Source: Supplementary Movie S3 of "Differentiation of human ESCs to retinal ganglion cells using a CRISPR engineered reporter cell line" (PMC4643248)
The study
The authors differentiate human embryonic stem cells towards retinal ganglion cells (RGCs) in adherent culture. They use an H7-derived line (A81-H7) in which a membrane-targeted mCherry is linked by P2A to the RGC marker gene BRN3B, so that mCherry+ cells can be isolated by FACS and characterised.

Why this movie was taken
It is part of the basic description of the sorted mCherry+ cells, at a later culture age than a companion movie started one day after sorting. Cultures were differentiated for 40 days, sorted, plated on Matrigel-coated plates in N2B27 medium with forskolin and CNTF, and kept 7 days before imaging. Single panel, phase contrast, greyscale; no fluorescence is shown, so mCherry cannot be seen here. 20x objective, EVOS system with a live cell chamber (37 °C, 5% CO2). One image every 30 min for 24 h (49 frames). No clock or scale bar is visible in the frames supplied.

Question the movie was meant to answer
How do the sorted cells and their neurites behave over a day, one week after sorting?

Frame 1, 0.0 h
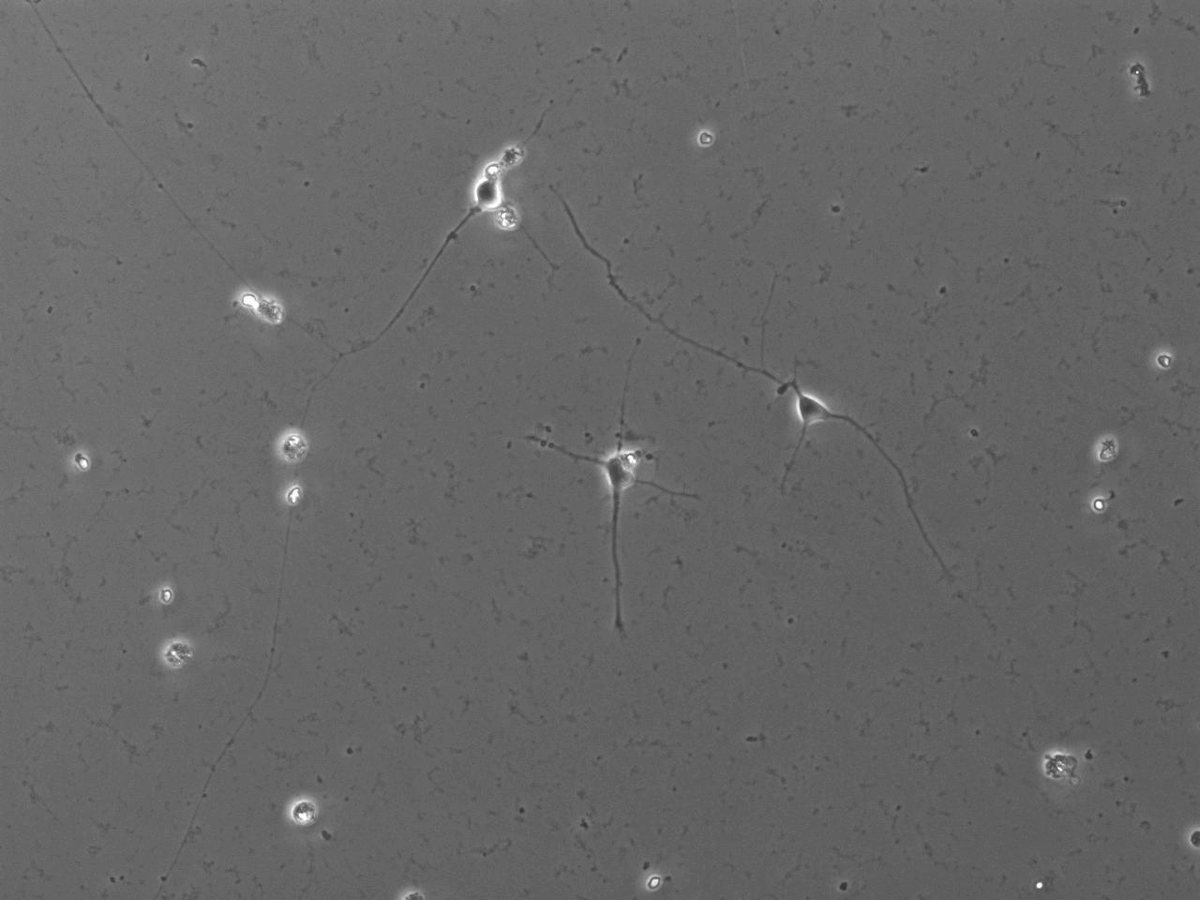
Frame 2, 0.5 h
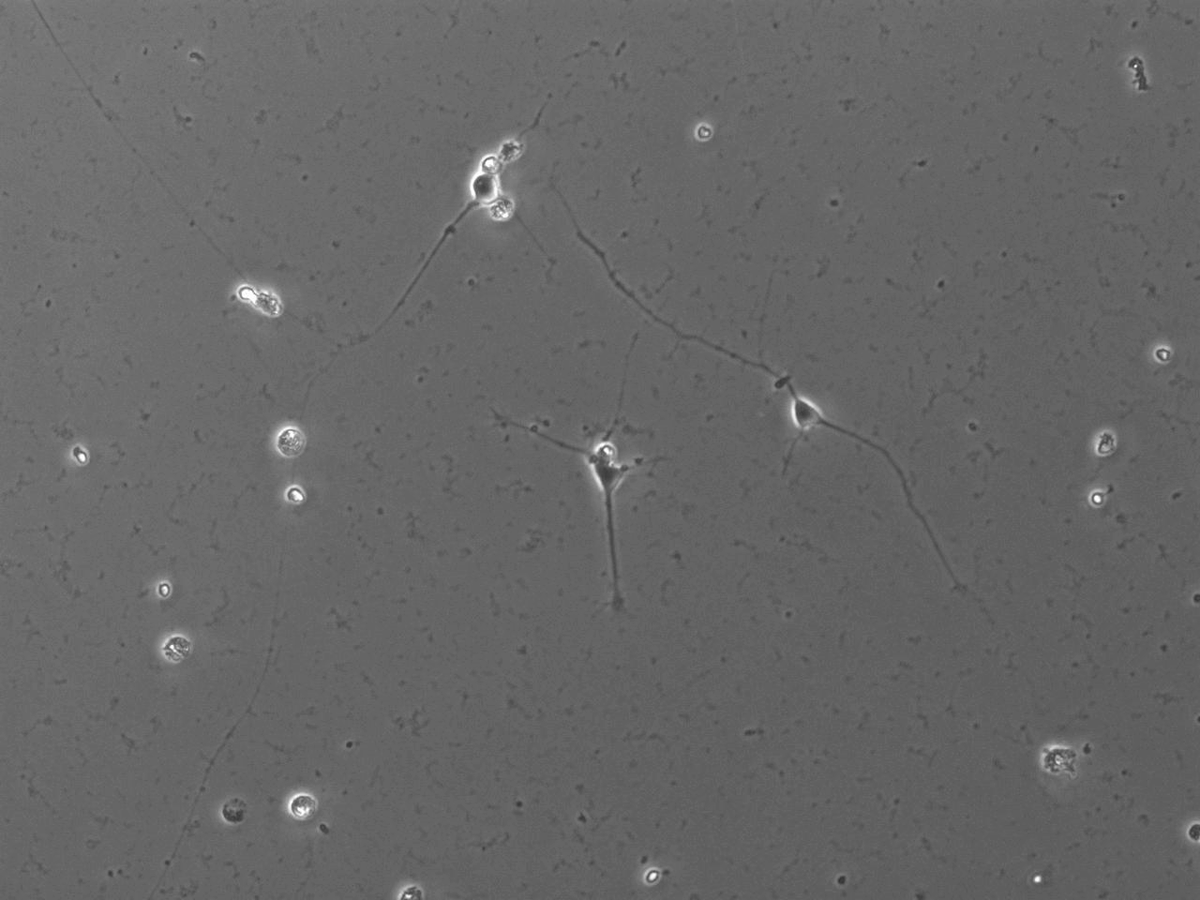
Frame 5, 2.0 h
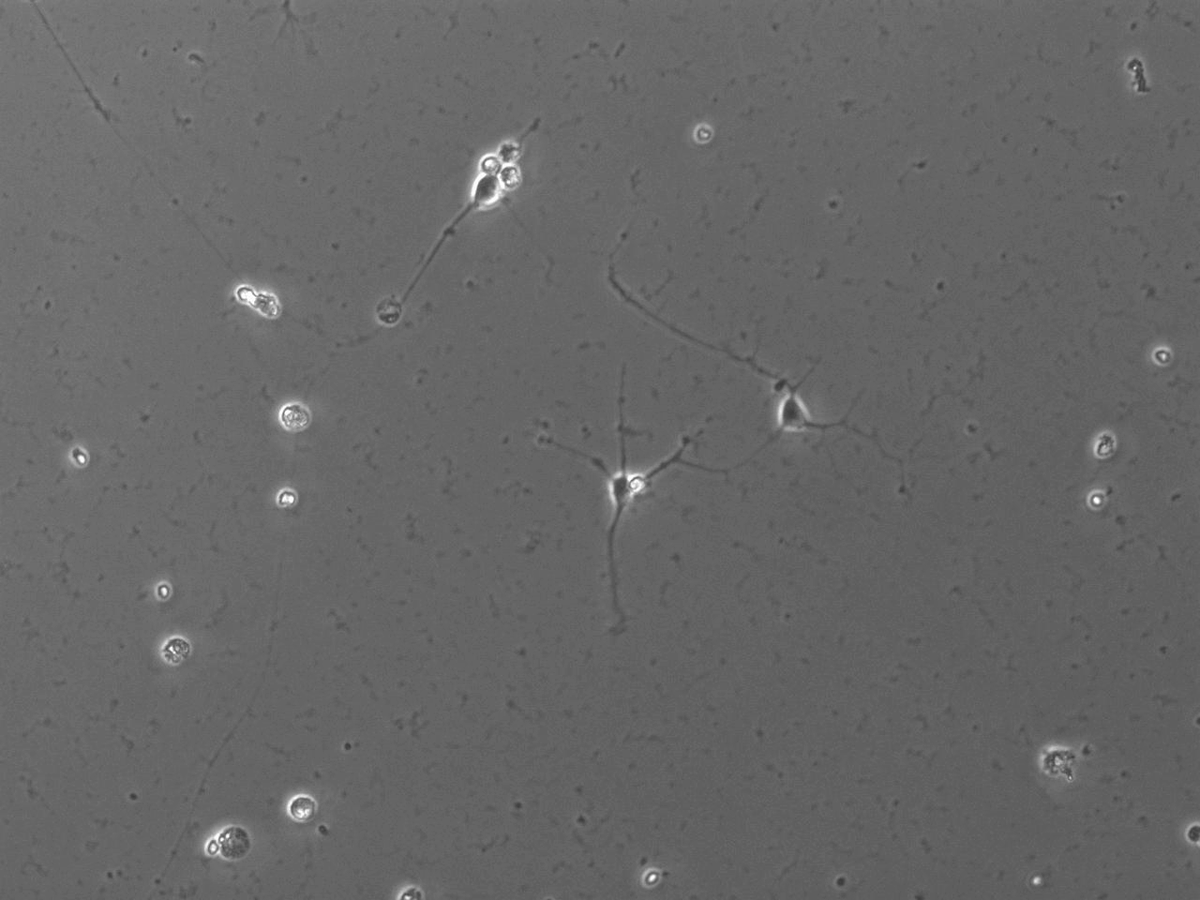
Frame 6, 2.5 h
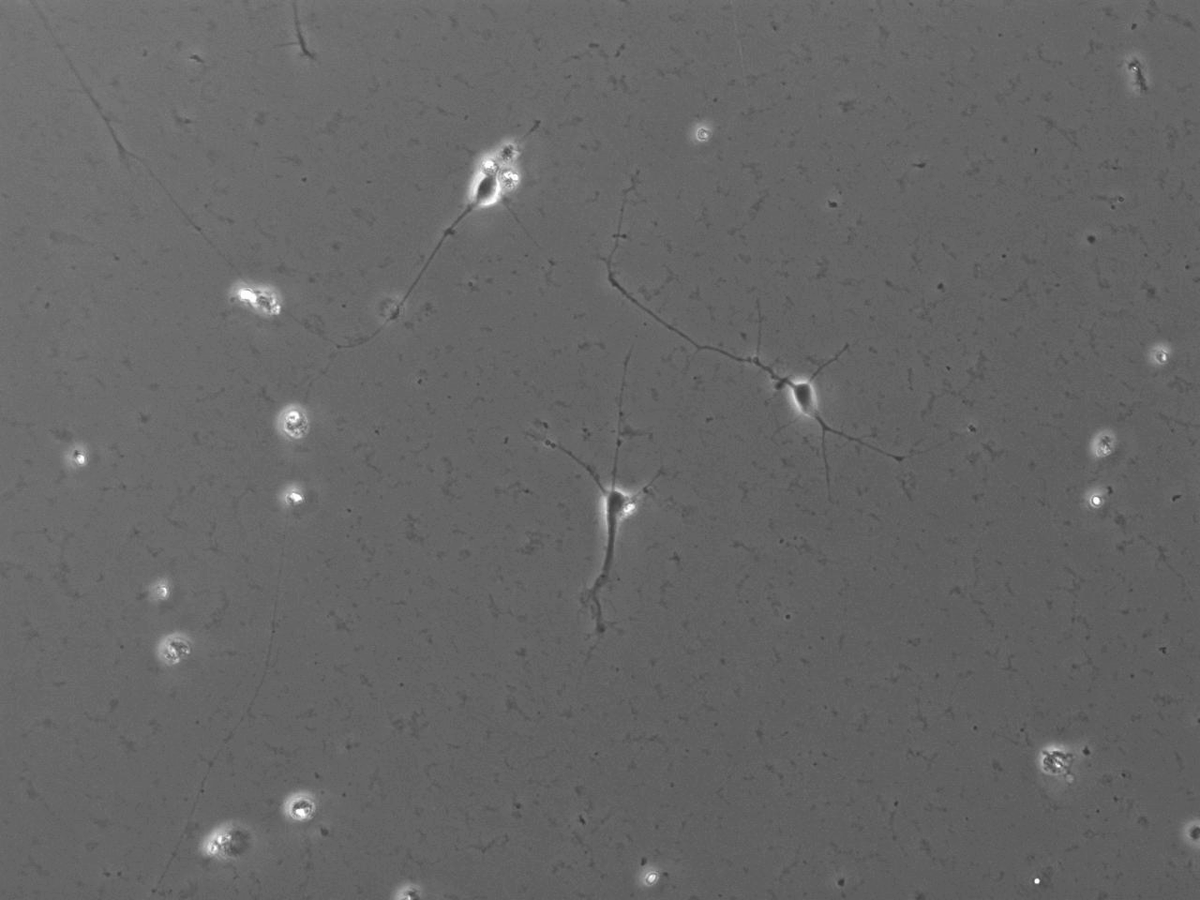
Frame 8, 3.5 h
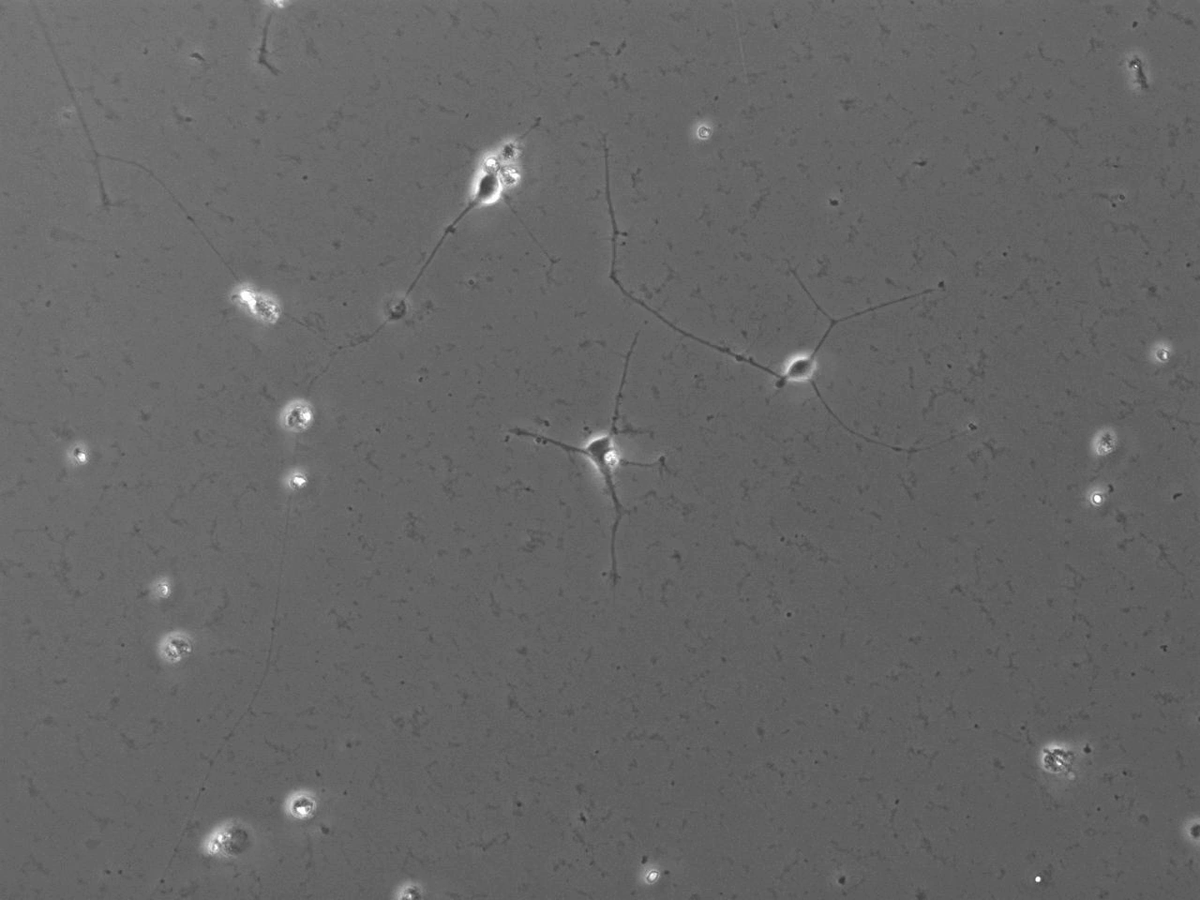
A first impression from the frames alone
Two dead-looking bodies travel up a thin neurite towards its kink and come together. Seen: at 0 h the bodies lie well apart on the fibre. The lower one moves steadily towards the upper one from about 3.5 h and touches it by about 6 h. The pair then moves on in steps (6.5 h, 8.0 h, 11.5 h) until it lies close below the kink. Meanwhile the kink and the rounded bodies away from fibres hardly move, and the thin fibre still extends below the pair. Loose drift or retraction of the whole fibre is therefore unlikely. Inference: the neurite surface hauls large cargo along itself (surface adhesion receptors coupled to retrograde actin flow or motors), or membrane or fibre is being reeled in locally. Alternatively, one body is a living cell or engulfing fragment pulling on the fibre. The notes treat these bodies as passive debris. Directed movement of whole-cell-sized debris on a sparse human neurite, lasting hours, would be unusual.

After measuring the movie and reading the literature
Dead-looking bodies shift along thin nerve fibres
In a day-long film of human retinal nerve cells, two dead-looking round bodies on a thin nerve fibre moved along it for hours and came together, while eight similar bodies elsewhere and the far part of the same fibre stayed in place; what moved them was not tested.

What is not tested comes first: nothing in these phase films shows that the bodies are dead, or which force moves them. No dye, fibre label or inhibitor is available.

What is seen. Two rounded, granular bodies sit on a thin fibre below a three-way junction. After drift removal, 8 of 8 bodies elsewhere stay within 1 px over 12 h, whereas the lower body climbs about 105 px and the upper about 66 px. The lower one closes on a nearly stationary upper one between 3 and 6 h, and the pair then advances in steps until it lies just below the junction. The first reader's description holds. Two points were missed: the upper body moved first, by a 44 px jump and a half-way return before 1.5 h, and after 17 h the pair is carried some 25-30 px down again as a growth cone passes it.

Is the fibre being reeled in? Not as a whole. Distal nodes hold their places, and a dot just below the pair travels away from it, from y 463 to about 550 between 7.5 and 16.5 h. Against this, another dot shifted up by about 20 px in the first hours, and the stretch between junction and bodies has no trackable mark, so local shortening there, or of the thread that seems to join the bodies, stays open.

Does it repeat? In 1 of 1 other movie opened. A single granular body in the companion film lies beside a neurite for about 13 h, appears to be touched, and then rides up and down over more than 100 px. It was picked because it moved, and non-movers there were not counted. In the present film a third body shifts 50 px, but with a bending fibre, and a fourth hardly moves. Contact with a neurite is therefore not sufficient.

Interpretation. Passive cargo moved by live neurites is the best reading (about 60%). Surface transport, the first reader's favoured cause, is possible but unproven; reversals and a passing growth cone point as much to plain pulling. Living cells remain possible, since somata slide on neurites in the companion film.

Novelty. Text and captions use the movies only for neurite extension and retraction. Large vesicles riding neurites in both directions are known (PMC8275823), as is pulling between tensed axons (PMC5478281). What is left is the cargo size and the duration, in three clear bodies. Cell-sized beads with a viability dye and actin or myosin inhibitors would decide.

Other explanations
1. Whole fibre shortening: about 0.05. Against: fixed distal nodes and a dot moving the opposite way. Shortening only of the stretch above or between the bodies is not excluded, as it carries no trackable mark: about 0.3, overlapping the best explanation. The early 20 px upward shift of one dot is a point for some fibre movement.
2. Surface-receptor/actin transport as the main driver (the first reader's preferred idea): about 0.3. For: long travel along a distally anchored fibre, precedent for vesicles. Against: far larger cargo, reversal, irregular steps.
3. One or both bodies alive and migrating: about 0.15. For: live somata slide on neurites in S2. Against: round, granular, no leading process seen, nearly constant area in the upper body until contact.
4. Drift, fluid or stage artefact: about 0.03 for the whole; against, the 8 references. The f2-f3 jump coincides with loose debris arriving, so that step alone may be fluid disturbance.

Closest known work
PMC8275823 (opened, passages) is nearest: large astrocyte-derived vesicles on cultured neurons. Same: extracellular cargo bound to neurites moves along them, 31% anterograde, 35% retrograde, 35% both ways, through a sliding surface receptor and actin. Differs: vesicles of roughly 0.2-1 um, mean 0.126 um/s. Left as new: whole-cell-sized bodies, human stem-cell-derived retinal neurites, hours, in a few examples and without a tested mechanism.
PMC5478281 (opened, passages): tensed axon shafts zip, unzip, and side protrusions pull other axons. Differs: no debris.
PMC5544698 (opened, passages): bulk forward axonal movement, citing beads bound to axons. Differs: growth-linked; here distal nodes are fixed.
PMC5299216 (not opened, abstract): actin-driven bead on a lamellipodium.
From memory only, not tested: older work on beads moved on neurites.

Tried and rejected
Automatic fibre tracing jumped to a crossing neurite at f20 and later, so only earlier frames were used. One-blob thresholding merged the bodies from f12; a two-component fit replaced it. Template and granularity tracks of the S2 body lost it in parts; quoted positions were checked on image strips. S2 static-debris centroids were too noisy. Coincidence of steps with growth-cone contact was judged by eye in a few events and not tested, so no causal claim is made. The tenth and last literature search had been used before a final query, which was refused. No search result matched cell-sized cargo on neurites; that is weak evidence of absence.

